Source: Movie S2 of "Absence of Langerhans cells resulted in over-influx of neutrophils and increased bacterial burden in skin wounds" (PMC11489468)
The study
The authors wound the back skin of mice and test what Langerhans cells (LCs), the resident dendritic cells of the epidermis, do during healing, by depleting them in some mice and imaging them live in others.

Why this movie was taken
It is part of the live imaging of LCs together with skin bacteria. An anaesthetised Langerin-EGFP reporter mouse, with LCs present, was punctured in the back skin with a 23-gauge needle, and live staphylococci (S. xylosus and S. sciuri, 1:1) were put on the wound. Green is EGFP in LCs; red is SYTO 64, the dye used to label the bacteria. Single-panel two-photon time lapse of the epidermis at the wound edge, begun about 5 h after wounding. The printed clock (h:mm:ss) runs from 0:00:00 to 0:55:57 over 51 frames, about 67 s per frame on average, although the legend says one every 40 s. Scale bar 5 µm.

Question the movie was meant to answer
How do an LC at the wound edge and the applied bacteria behave relative to each other over about an hour?

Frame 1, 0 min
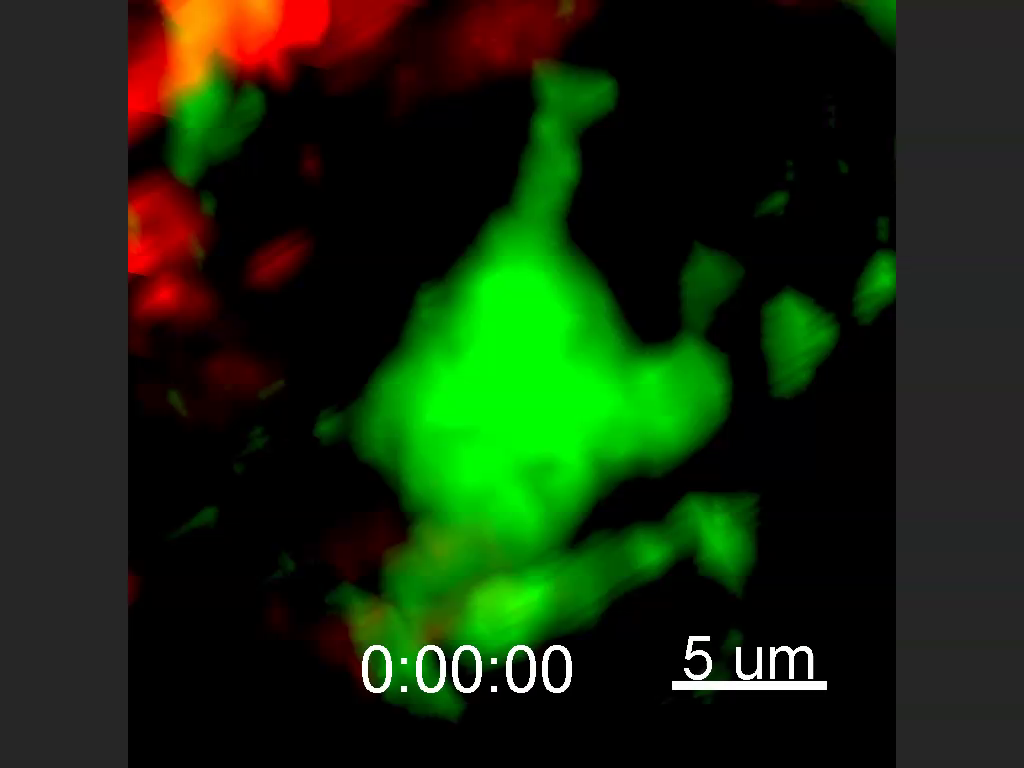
A Langerhans cell, the epidermis's resident dendritic cell, sits at the edge of a roughly 5-hour-old needle wound to which live staphylococci have been added. In intact epidermis, Langerhans cells normally stay anchored among keratinocytes by adhesion molecules such as E-cadherin. They extend actin-supported dendrites between their neighbours to sample antigen, and after activation they can loosen these contacts and migrate. The movie asks whether a wound-edge cell reaches toward, touches or takes up bacteria, or whether the bacteria simply settle around it.

The cell already has processes out. EGFP fills a body about 8–10 µm across, a slender dendrite about 5 µm long with a widened tip, a blunt lobe on one flank and a longer process running from the base. Separate EGFP patches nearby may be dendrites of this cell or its neighbours, joined outside the imaged volume.

SYTO 64 marks dense material mainly on one side, and the slender dendrite's tip already abuts a dimmer part of it. Most patches exceed a single coccus of about 1 µm, and the largest is as big as a nucleus. They could be bacterial clumps, but the dye binds any nucleic acid, so stained host nuclei are an equal possibility. Weaker SYTO 64 signal overlaps EGFP at the cell's base, suggesting contact, but overlap in depth could look the same, so uptake is unproven.

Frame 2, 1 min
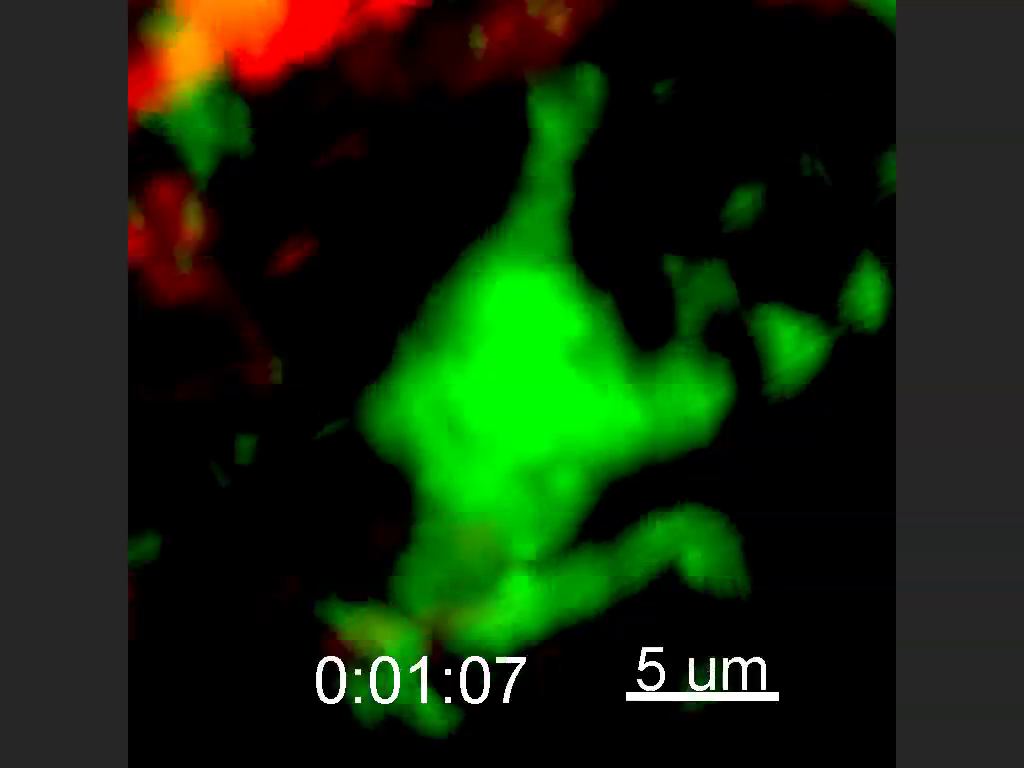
The Langerhans cell stays in place relative to its surroundings over this first minute and makes, at most, small adjustments at its edges. Its body and main processes keep their arrangement, as expected of a cell still held among keratinocytes. The process from the base now ends in a smoother hook, the blunt flank lobe looks slimmer, and the tip of the slender dendrite is less flared, with almost no change in its length. Local actin remodelling could reshape tips this quickly, but one interval cannot separate that from a small shift in focal depth, especially as the view seems to have been realigned on the cell.

The cell shows no clear advance toward the dense SYTO 64-labelled material, and that material does not close in on it. Weak SYTO 64 signal still overlaps the base, so it is not a single-frame flicker. Persistence fits attached or internalised bacteria, but also material lying above or below the cell.

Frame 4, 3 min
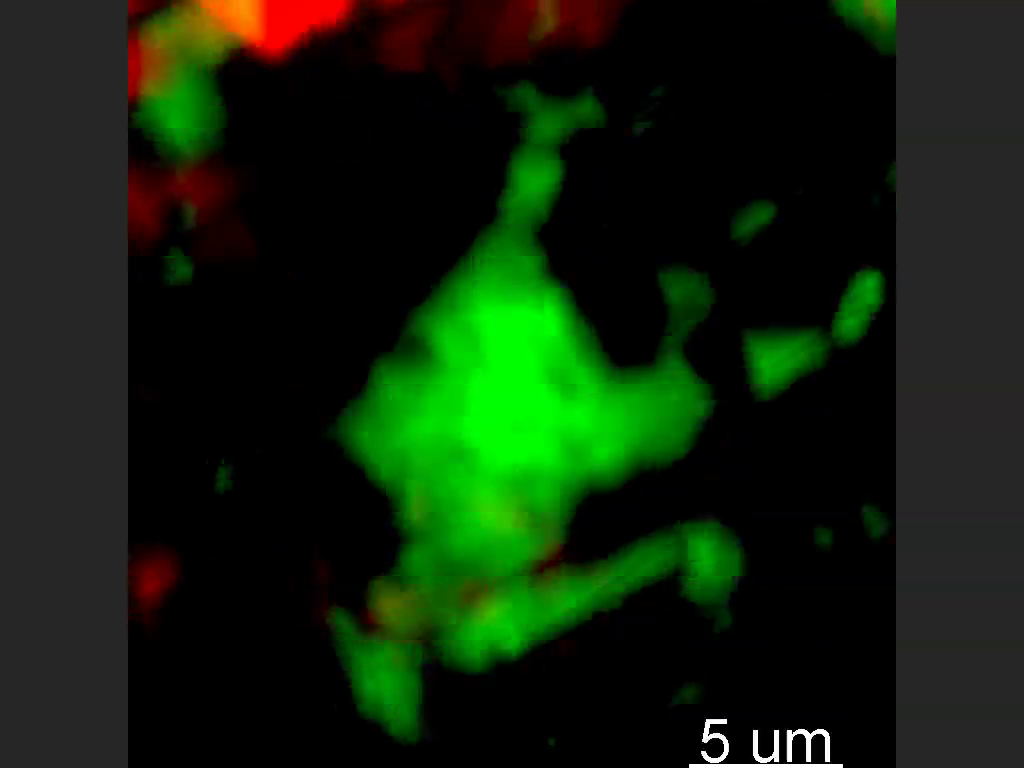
The Langerhans cell keeps its body anchored while it reshapes its processes, as expected of a cell probing its neighbourhood rather than migrating. Its slender dendrite turns from a broad end into a thin spike that reaches about 2 µm further at 2 min and runs into or across the dim edge of the SYTO 64-labelled material beyond it. By 3 min the spike is gone and the tip is a small fork on a thinner, beaded shaft at its former length. This is the dendrite's furthest reach so far, yet it brings nothing back that can be seen, and overlap in depth could mimic the contact. The process from the base straightens and narrows, ending in a rounded knob. Actin turnover could drive both changes within two minutes, though slight depth shifts could contribute.

Small SYTO 64 spots now stand out more clearly in the cleft between the body and the basal process and where the base meets a neighbouring EGFP patch. Their persistence there makes close association more plausible, but no cup closes around them, so uptake remains unproven. A faint EGFP bridge from the flank lobe to a nearby patch disappears and returns, which suggests the patch is a dendrite of this cell crossing the edge of the imaged depth.

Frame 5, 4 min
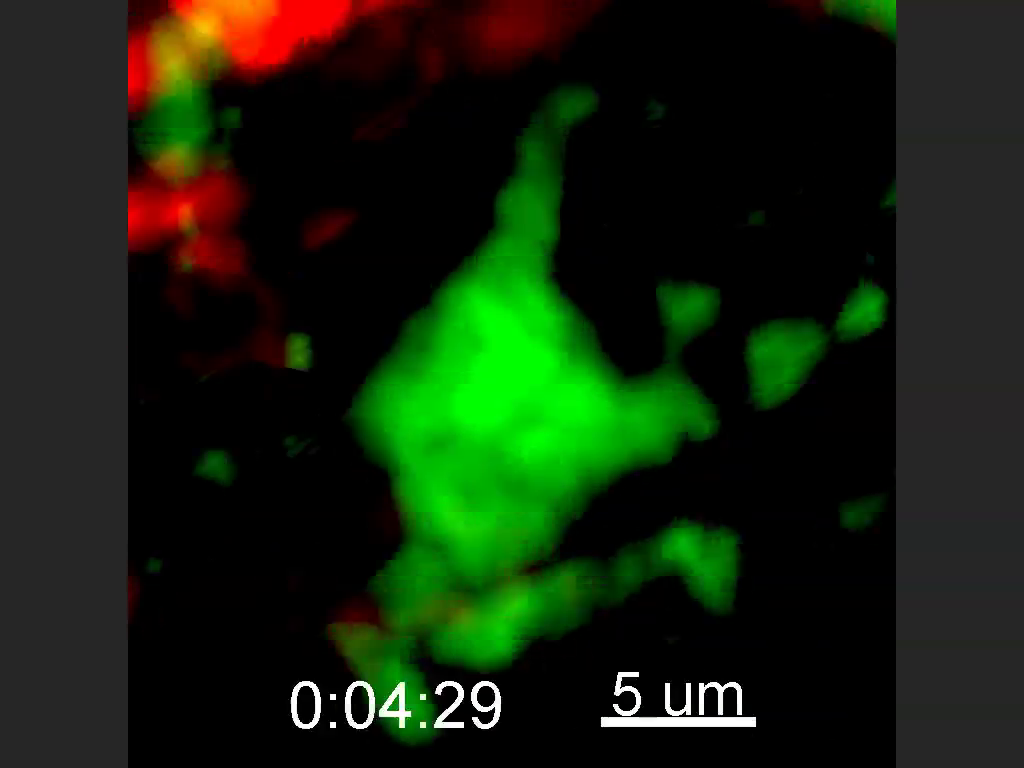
The Langerhans cell remains anchored and keeps remodelling its dendrite tips, but it does not turn toward the SYTO 64-labelled material to one side. The slender dendrite loses one arm of its fork and keeps the arm farther from that material, at nearly unchanged overall length, so its tip now stands about 1 µm clear of the stained band it had been touching. Such trial-and-withdrawal fits actin-driven probing. The basal process thins midway to its knob, and the flank patch again joins the lobe by a fine thread, supporting its being part of this cell.

The side material brightens again, covering about twice the area it did a minute earlier, and a separate fragment about 1.5 µm long lies roughly 4 µm from the cell. Similar material and a similar fragment were in view at 0–1 min and faded at 2–3 min, so this is a return, not an arrival. Staphylococci cannot swim, and such coming and going favours small changes in imaged depth, with fluid or tissue movement as alternatives. SYTO 64 signal in the basal cleft also weakens but persists beside the neighbouring EGFP patch; the cell shows no engulfment.

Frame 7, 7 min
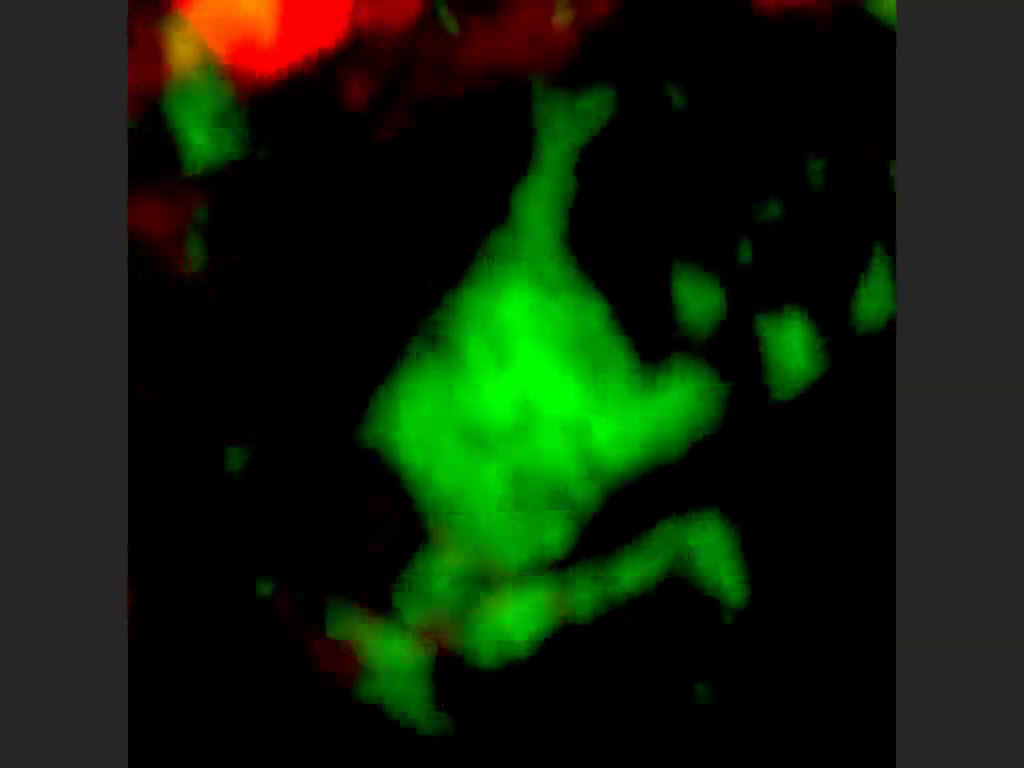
The Langerhans cell stays anchored and renews the probing at its dendrite tip. The slender dendrite regains the arm it had lost, first as a squat T and then as an open fork with arms about 1 µm long, while the shaft barely lengthens. The earlier loss was therefore not a lasting turn away from the SYTO 64-labelled material. The renewed arm ends within about 0.1–0.4 µm of its dim edge in this view, close enough to be touching, but one regrowth does not show attraction. Repeated branching at a stable tip suggests local actin assembly and retraction. In uninfected mouse skin, Langerhans cells are likewise immobile but occasionally extend and withdraw dendrites in repeated cycles (PMC2583051), so bacteria are not needed to explain this.

The basal process loses its thin midsection and becomes a smooth, bent arm. The flank lobe rounds up as its thread disappears again.

The side material fades steadily and its separate fragment vanishes with no dendrite near it, so drift or a depth change is likelier than uptake. General bleaching of the dye is unlikely because the large mass stays bright. Weak SYTO 64 signal persists where the base meets the neighbouring EGFP patch, still without visible engulfment.

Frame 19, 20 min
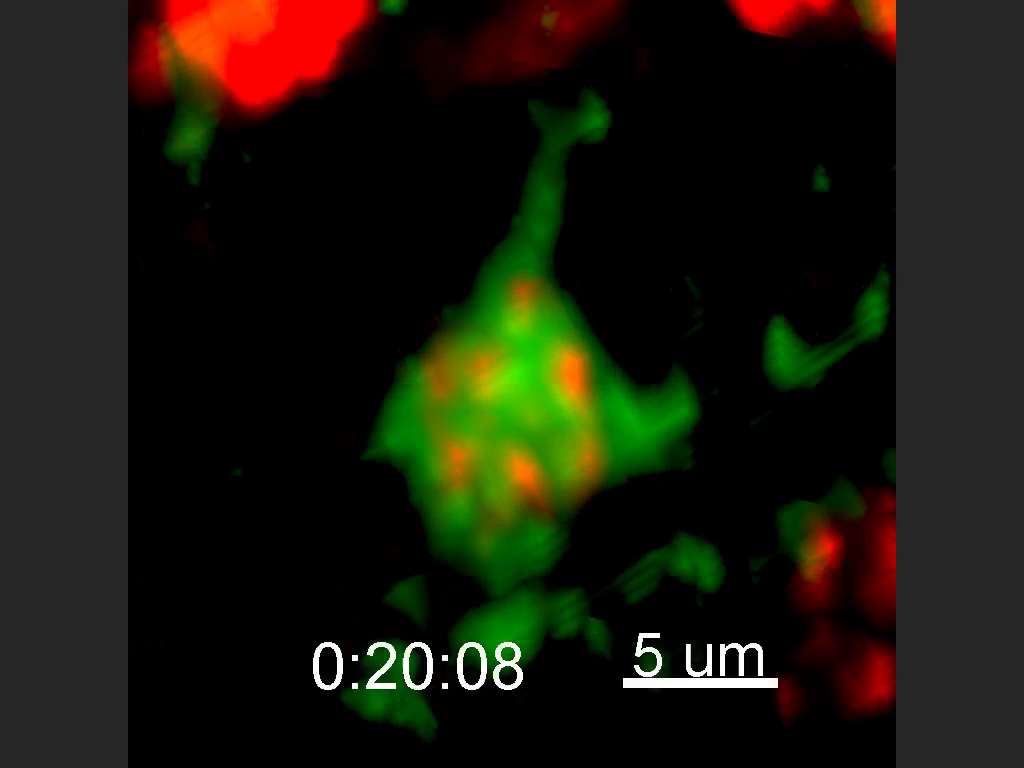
The Langerhans cell now holds SYTO 64 signal across its body, the main change so far. A first faint focus shows at 11 min, about five by 12 min and six or seven by 13–15 min, each around 1 µm; they then brighten together. This fits cocci held in phagosomes, or bacteria lying over the cell. However, the foci keep fixed relative positions and spread over an oval about 7 µm across that occupies most of the body, leaving little room for a separate nucleus. No particle is seen entering through a dendrite or cup. SYTO dyes can enter host cells and bind their nucleic acid, and mouse nuclei contain compact, DNA-dense chromocenters (PMC9616805), so gradual staining of the nucleus is the better explanation. A similar group of foci starts to show beyond the basal process from about 14–19 min, probably another host nucleus.

The cell stays anchored, and its EGFP dims steadily. Its forked dendrite shortens by about 2 µm at 11 min, is whole a minute later and breaks at 18 min before rejoining. The basal process likewise breaks and rejoins, so both probably cross the imaged depth.

At 16–17 min a 1.5–1.8 µm particle bright in both channels appears beside the new foci; the cell does not reach it. Signal at the base fades after about 18 min without visible transfer into the body.

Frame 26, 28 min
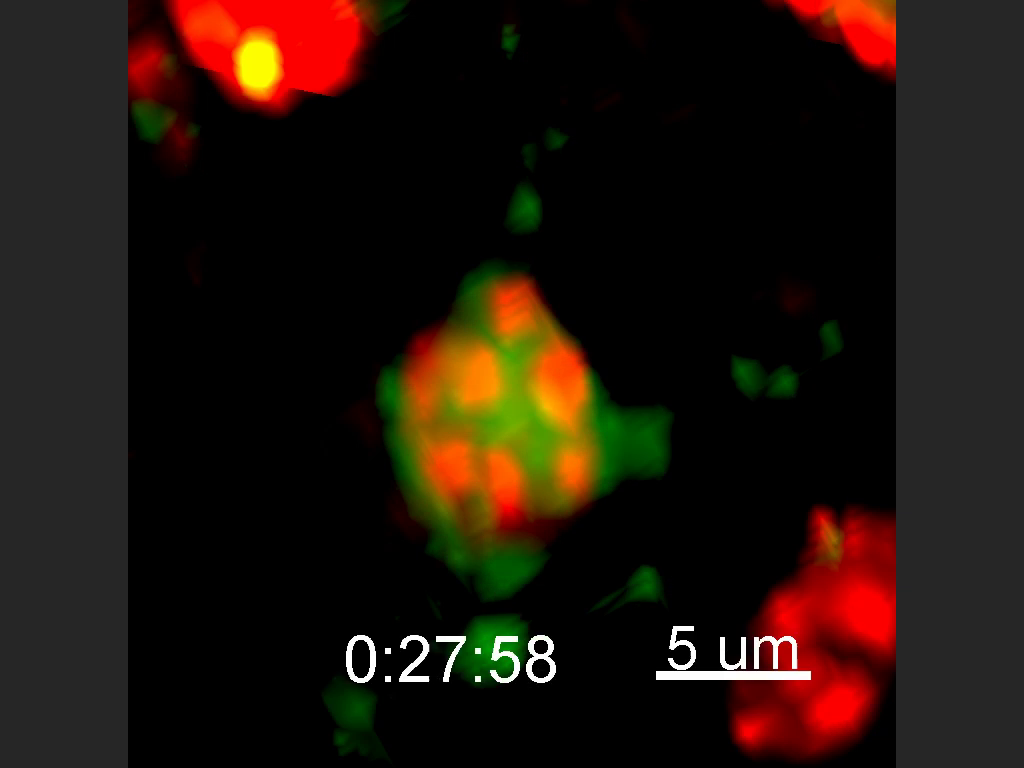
The Langerhans cell takes on more SYTO 64 throughout its body while its EGFP continues the steady fall seen since the start and its dendrites become discontinuous. The same six or seven foci brighten and broaden to about 1.5 µm, with no newcomer arriving from outside. Together they fill an oval about 6 by 8 µm with an EGFP rim, which strengthens the case for a nucleus whose compact chromatin is binding dye. Phagocytosed cocci remain possible, but they would more likely arrive singly and shift about.

The stained body beyond the basal process is rounded, over 5 µm wide, holds similar foci and brightens over the same minutes, as expected of a neighbouring host nucleus reached by the same dye.

The slender dendrite breaks at 22 min, is whole again at 23–24 min, breaks and partly rejoins up to 27 min, and is only fragments at 28 min. Its reconnection argues against steady retraction. Since EGFP was already dimming before the dye entered, bleaching or a depth shift could hide thin parts, though a leaky membrane is possible; the body keeps its place and its outline stays largely intact.

A particle about 1.5–2 µm across, bright in both channels, flickers over the large distant mass at 21–28 min and changes place between frames. It could be bacteria or autofluorescent debris, and it never nears the cell.

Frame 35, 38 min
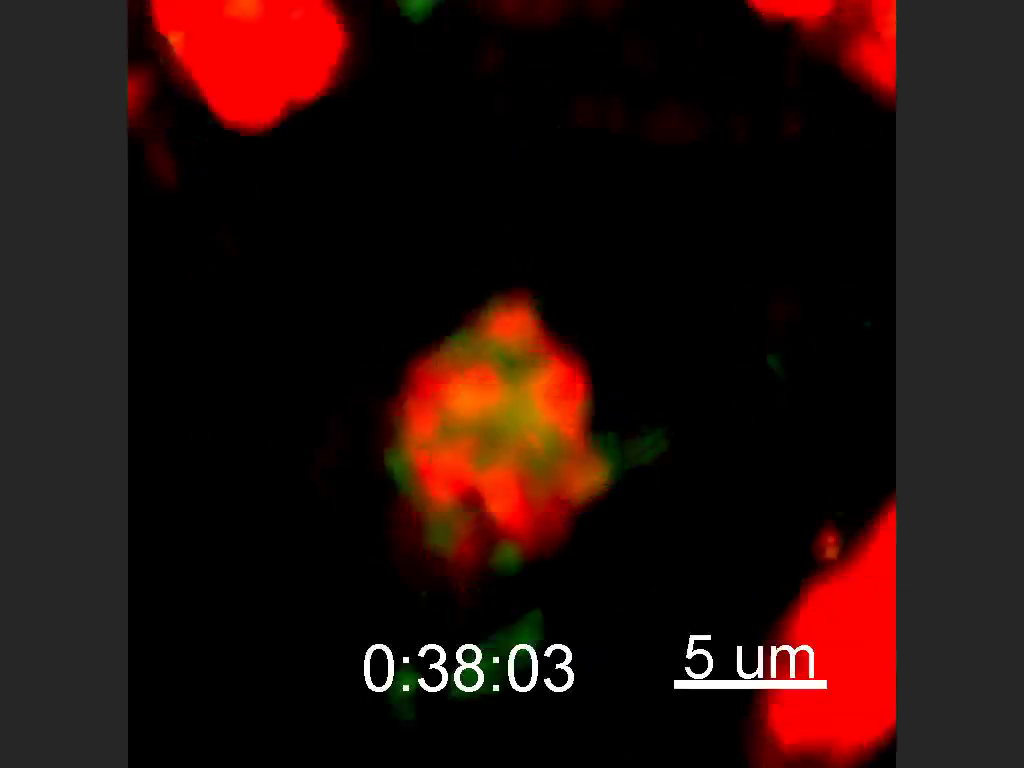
The Langerhans cell keeps accumulating SYTO 64 while its EGFP falls to about half its 28-min level. The foci hold the same arrangement throughout, one at the apex, a pair below and a row toward the base, blurring at 38 min without losing their places. A fixed pattern brightening in place strengthens the reading of chromatin taking up dye, and again no particle enters from outside.

The neighbouring nucleus brightens in parallel until its foci vanish into a uniform, saturated mass. It now resembles the large distant mass that was bright from the start, which may therefore also be a host nucleus that stained sooner.

The slender dendrite is back as a nearly continuous process about 4.5 µm long at 29 min, shows in pieces at 32 and 34 min, then is essentially lost from view. The flank lobe narrows at 30–31 min, broadens again at 34–36 min and is a thin remnant at 38 min. Such returns favour parts slipping in and out of the imaged depth over simple retraction, and because separate EGFP patches fade too, bleaching probably contributes. Membrane damage could explain both rising dye and EGFP loss, yet the body neither rounds up nor breaks apart, so death is not shown.

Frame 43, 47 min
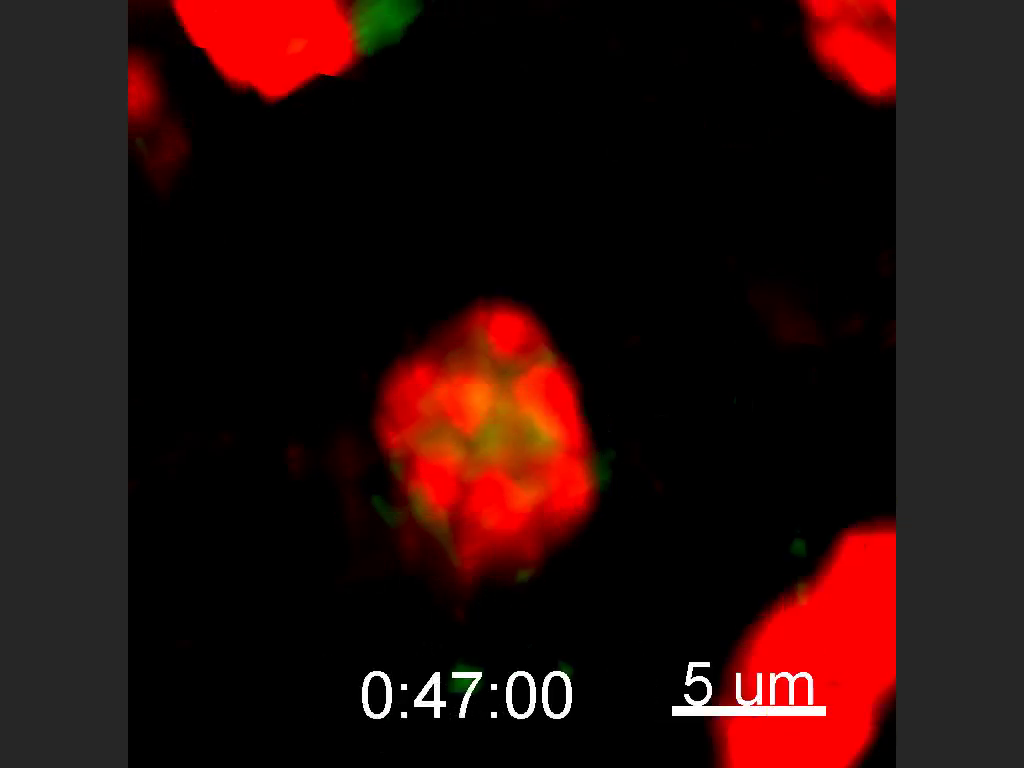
The Langerhans cell keeps its SYTO 64-stained foci in the same arrangement while its visible EGFP processes shrink to scraps. The foci that looked blurred at 38 min are distinct again by 39–40 min, so the blurring was probably a focus effect rather than a rearrangement. Their stable apex, pair and basal row still favour chromatin over cocci in moving phagosomes, though a packed bacterial load is not excluded. The cell also keeps its distance from the neighbouring stained nucleus to within about 1 µm, so it is still anchored.

EGFP persists between the foci. Small free EGFP can enter a nucleus, so this fits nucleoplasm between dense chromatin, but also cytoplasm between phagosomes. Its retention argues against complete membrane rupture.

The flank patch disappears, returns at 45–46 min joined by a thin thread, then nearly goes again, so the cell may still have processes too dim or too deep to see.

The particle with both signals beside the neighbouring nucleus flares to about 1.7 µm at 41 and 44 min, close to the place where one first showed at 16 min. It could be a bacterium, cell debris or autofluorescent material; the Langerhans cell does not reach toward it.

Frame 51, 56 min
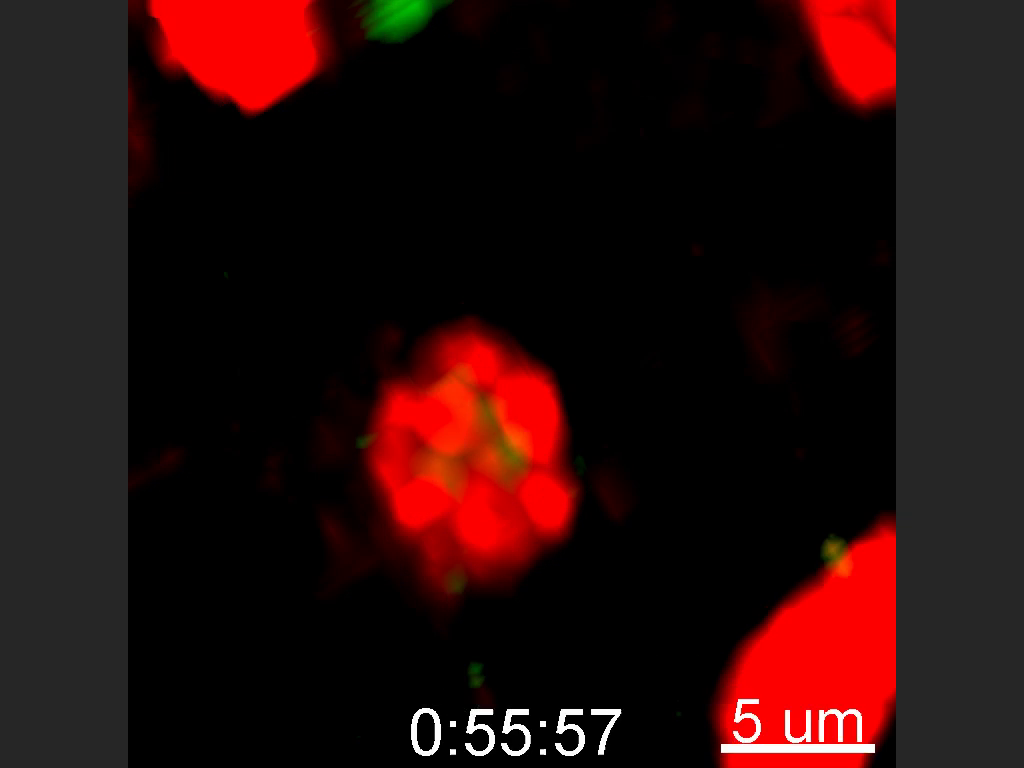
The Langerhans cell ends the hour still in place, with a body packed with SYTO 64-stained foci and no continuous EGFP dendrite in view. The apex, pair and basal row remain recognisable through small changes in focus, in the arrangement first seen at about 13 min. SYTO 64 signal has nearly levelled off, as expected if the binding sites are filling, although display saturation could hide a further rise. The EGFP-containing gaps narrow to thin seams, mostly because EGFP itself keeps fading. Packed cocci remain possible, but no particle joins or leaves.

The flank process reappears only as short scraps at 49, 51 and 54 min, so lasting outgrowth is not seen. An EGFP patch beside a distant stained mass, which came into view during the second half of the hour, stays bright. It probably entered the imaged volume late, so it does not rule out bleaching of the cell that was exposed throughout. Retraction, cytoplasmic EGFP loss or a depth change could also have contributed.

The particle with both signals flares at 49 and 53 min but stays beside its neighbour. Over the hour, the cell neither chases nor visibly engulfs bacteria; whether it contains any remains unresolved.

